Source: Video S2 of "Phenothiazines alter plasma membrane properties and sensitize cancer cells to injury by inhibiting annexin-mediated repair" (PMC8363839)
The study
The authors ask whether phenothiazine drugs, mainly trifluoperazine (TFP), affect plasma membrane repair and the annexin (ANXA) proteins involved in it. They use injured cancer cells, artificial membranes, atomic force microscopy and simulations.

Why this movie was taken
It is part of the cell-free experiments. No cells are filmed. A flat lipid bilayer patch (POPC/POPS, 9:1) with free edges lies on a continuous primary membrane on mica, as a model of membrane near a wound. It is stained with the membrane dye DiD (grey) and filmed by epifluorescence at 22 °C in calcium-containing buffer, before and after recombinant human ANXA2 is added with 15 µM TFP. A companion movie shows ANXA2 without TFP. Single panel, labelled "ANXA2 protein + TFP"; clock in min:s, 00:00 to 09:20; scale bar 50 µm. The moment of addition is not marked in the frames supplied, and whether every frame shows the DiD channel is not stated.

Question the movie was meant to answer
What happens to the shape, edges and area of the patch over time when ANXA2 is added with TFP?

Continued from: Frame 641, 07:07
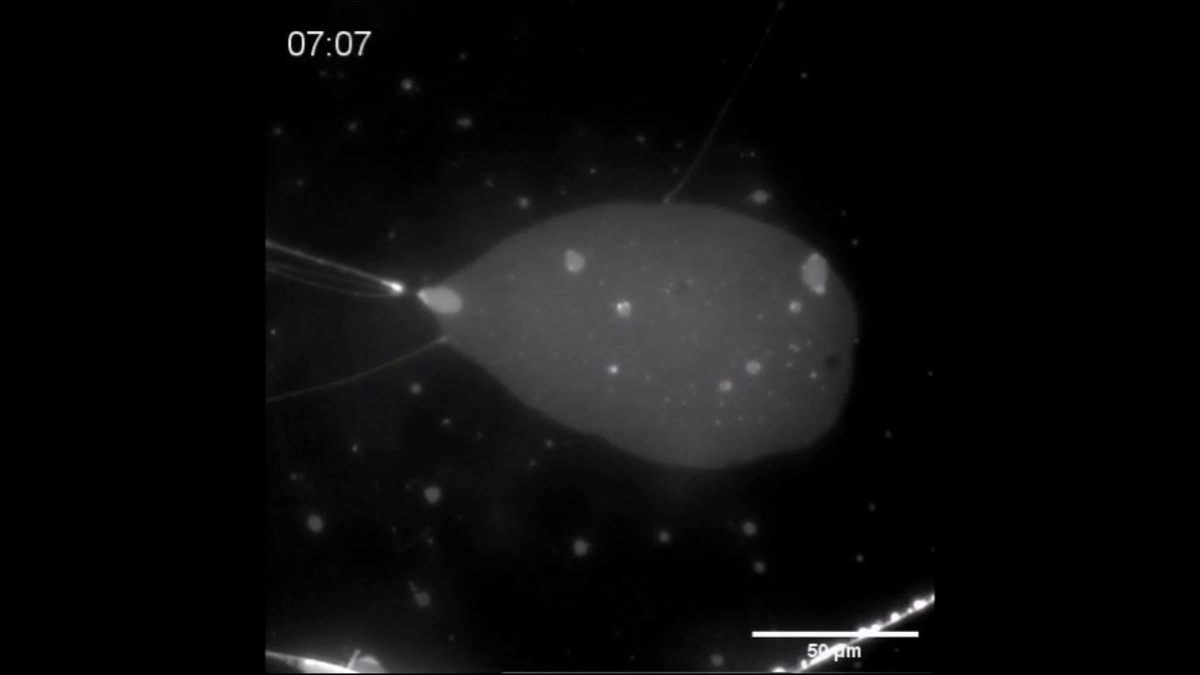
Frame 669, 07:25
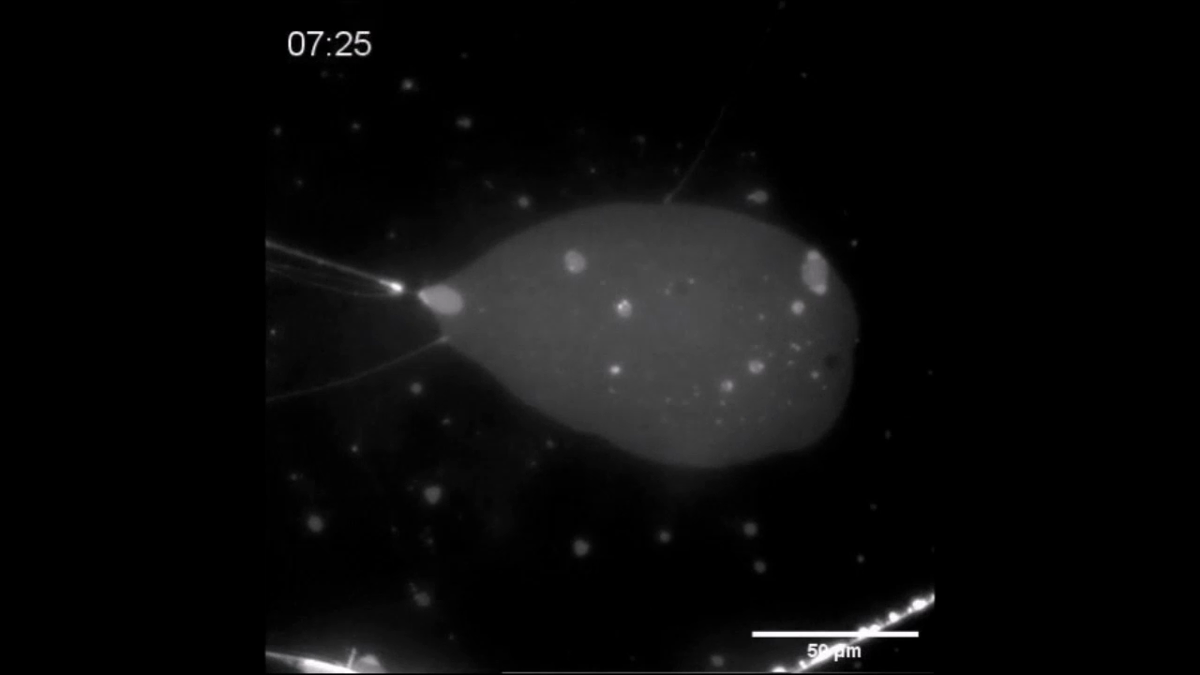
The patch holds its outline over these 18 seconds, with its free edge flat and neither advancing, scalloping nor retracting, so the spreading seen earlier has effectively paused at the border. Inside, several embedded bodies in the middle and broad half still creep about 0.5–1 µm toward the broad end, while the narrow-end knot, the central body and most spots on the surrounding membrane barely move. Drift alone therefore does not explain the creep. Lipid may still be rearranging within the fluid sheet, or buffer flow may be nudging bodies loosely attached on top; without edge movement, the creep cannot be taken as continued expansion.

The largest body lengthens only marginally, but its other tip brightens too, so it now carries a dense cap at each end, as if its membrane were folding there. The narrow-end knot stays a single ellipse, so the reshaping noted at 07:07 has slowed. The blebs still persist beside a flat, unretracted edge, but whether ANXA2 is bound remains unseen.

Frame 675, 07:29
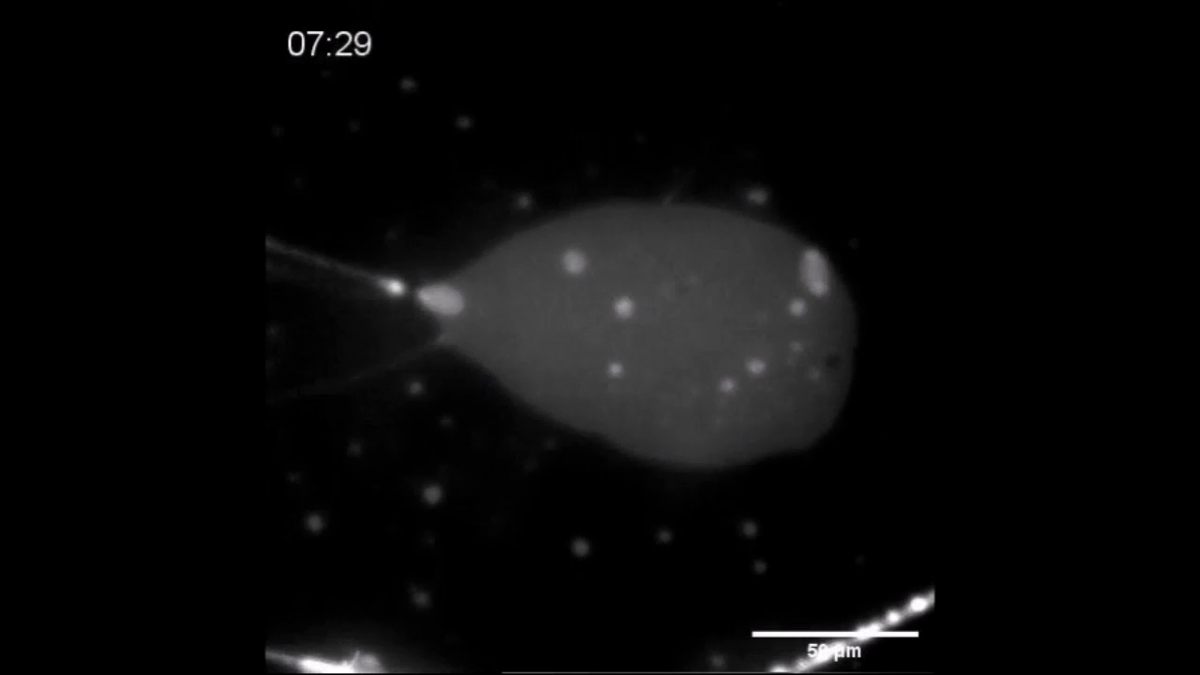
The patch shows no real change over these four seconds. Its free edge stays flat and in place, without rolling, folding or retracting. At the slow rates seen since 05:56, any spreading in this time would be too small to detect.

The puncta and thin strands fade together, in the patch and on the surrounding membrane, and the central body's cap blurs into its sphere. All of this appears in the last step, as at 04:45, so it is a focus shift and not lipid aggregates dissolving or strands detaching. The largest body and the narrow-end knot keep their elongated shapes and stay well defined. They may stand above the sheet, but large objects survive defocus better anyway, so my suggestion at 04:45 that this reflects height is weak. The interval adds nothing new on whether ANXA2 is bound or what TFP is doing.

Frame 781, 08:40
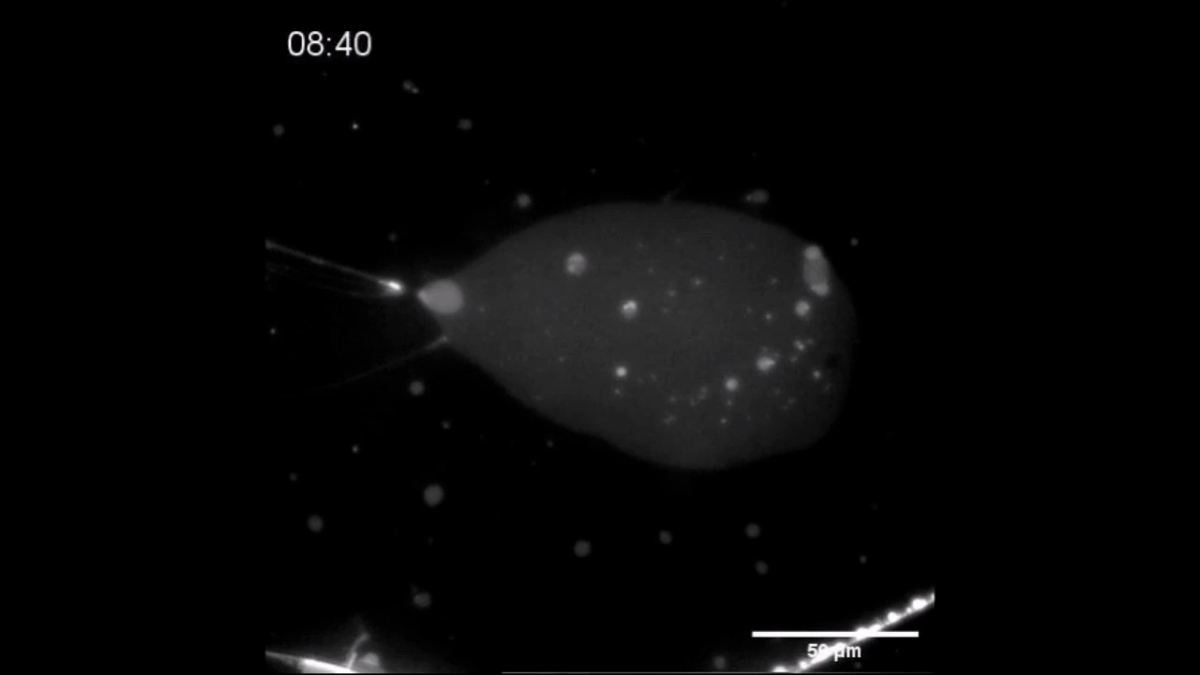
The patch holds its area with a flat free edge while soft lipid bodies keep reshaping. The border stays in place at the broad end and along the lower side, with no rolling, folding or retraction. At the narrow end the knot continues the rounding begun when its lobes joined, going from an ellipse to a fuller teardrop about 10 µm wide, its tip pointing toward the strand. Membrane tension could draw it into this form, and some lipid may still be entering it. The largest body keeps its elongated shape, with distinct bright tips, and several smaller bodies brighten against the dimming sheet; part of that gain comes with the change of focus. Outside the patch, the neighbouring bright lipid throws out thin, waving tubules by 08:32, so membrane there is bending strongly although the patch's edge is not.

The puncta return by 07:52, confirming the focus shift. Several bodies in the middle and broad half move about 1–3 µm toward the broad end, against about 0.2 µm for the surrounding membrane. That supports slow lipid flow within the sheet, or bodies sliding on it, without net spreading. TFP could be keeping ANXA2 from drawing in or bending the edge, but this needs the ANXA2-only movie for comparison.

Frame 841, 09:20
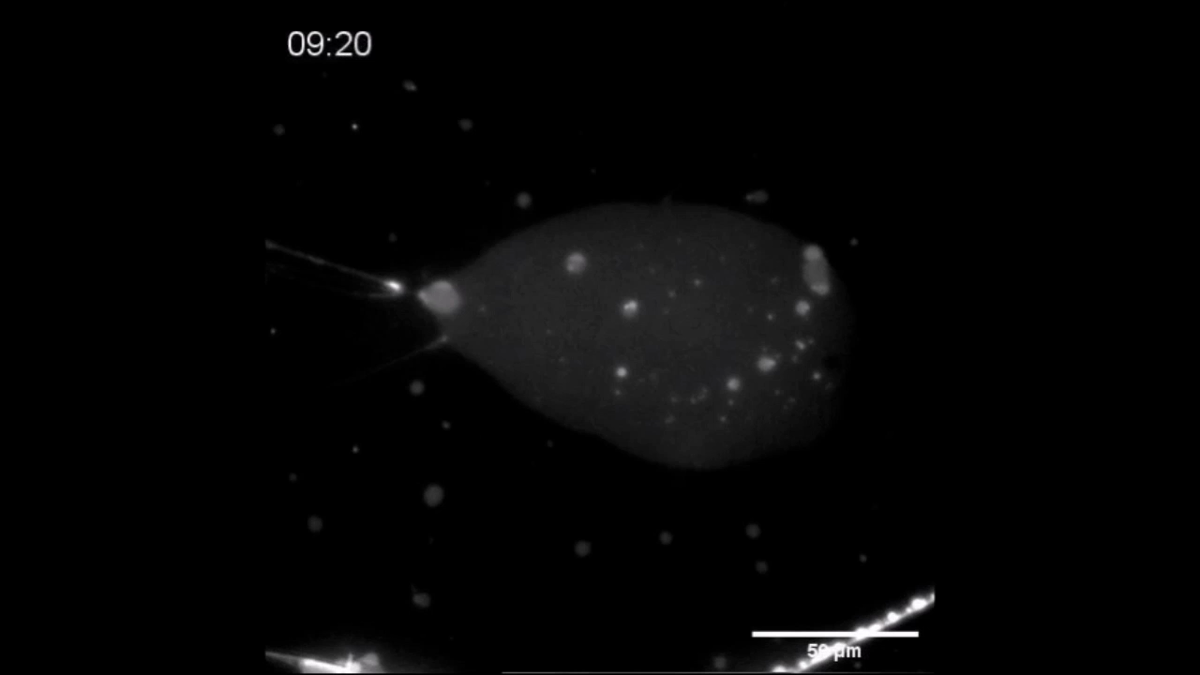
The patch ends the movie close to mechanical rest: its free edge stays flat and holds position over these 40 seconds. One body in the lower broad half creeps about 0.5 µm toward the broad end, while most others barely move, so the internal flow or sliding has nearly stopped. The broad-end rim grows fainter as DiD dims, which is loss of contrast rather than retraction. The narrow-end knot does not grow, weakening my suggestion at 08:40 that lipid was still entering it. Outside the patch, the long tubule on the neighbouring bright lipid shortens to a stub within about 10 seconds, having probably retracted or swung out of focus.

Overall, the patch blebbed, lost roughly a tenth of its area to the blebs, then spread to some 10–15% more than it started with, its edge never scalloping, rolling or lastingly retracting. Blebs that grow from spots inside the patch fit ANXA2 having acted; their halt at about 10 µm and the advancing edge do not. In the companion ANXA2-only movie the blebs grow larger and the edge breaks into deep scallops while the patch loses much of its area. The contrast fits TFP blunting ANXA2's action, whether by reducing binding or altering the lipid, but bound protein is not shown and each condition is one patch.

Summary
The system models membrane near a wound: a charged bilayer patch with free edges lies on a continuous bilayer. Calcium lets ANXA2 bind POPS; in earlier work this made blebs grow inside such patches while their edges retracted [PMC6037701]. TFP can insert among the lipids and alter binding or mechanics. The patch was still until 01:34, when the signal jumped, probably as solution was added; strands then beaded and the patch spread by about 2–3%. By 02:13 its narrow end had condensed into a knot and largely separated from the upper strands. From 02:22 to 02:49 blebs grew to about 10 µm and the patch lost roughly 9% of its area, about what the blebs would hold. It then spread as a flat sheet, by about 18% between 02:49 and 04:42. Spreading had nearly stopped by 05:56, although bodies kept creeping, changing shape and brightening. By 09:20 the patch was almost at rest, roughly 10–15% larger than at 00:00. The main body of the patch never rolled up. TFP expanding the sheet is a plausible cause, but unproven. DiD dimming is mostly photobleaching, probably.

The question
With ANXA2 and TFP, the patch blebbed and shrank briefly, then spread modestly and settled. Its free edge stayed flat, without sustained retraction; only the narrow end condensed. Compare 00:00 and 01:38 with 02:49, 04:45 and 09:20. In the companion ANXA2-only movie, blebs reach well over 10 µm, the edge breaks into deep scallops and the patch loses roughly 40% of its area within about 75 seconds of the first response. TFP therefore seems to blunt ANXA2's effect without abolishing blebbing. A review reports that TFP inserts into the membrane, thins it and weakens ANXA2 binding [PMC10701681], which would fit. This movie cannot show binding, each condition is one patch of different size and surroundings, the addition time is inferred, and the faint rim limits late measurements.

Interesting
The patch reversed direction: it lost area to blebs, then spread past its starting size while the largest bleb kept its size. TFP or fusing vesicles may add area. I am confident of the spreading, not the cause. TFP-only and buffer-only additions, and labelled vesicles, would test it.

Round bodies appeared inside the patch and, from about 03:00, more spots appeared on the surrounding membrane, so a free edge may not be needed. Those in the patch are probably blebs, some grown from existing spots; those outside could be local buds or settled vesicles. Confocal stacks, with differently dyed patch and primary membrane, would show their source.

A separate lipid border near the scale bar, thin and smooth at 01:38, beaded from about 03:27 and brightened although the patch dimmed, and neighbouring lipid put out waving tubules at 08:32–08:40. Membrane there bent strongly while the patch's edge stayed flat, so TFP did not still every structure. I am fairly sure of the change, but not its mechanism. Labelled ANXA2 and wider-field imaging, with and without TFP, would test it.

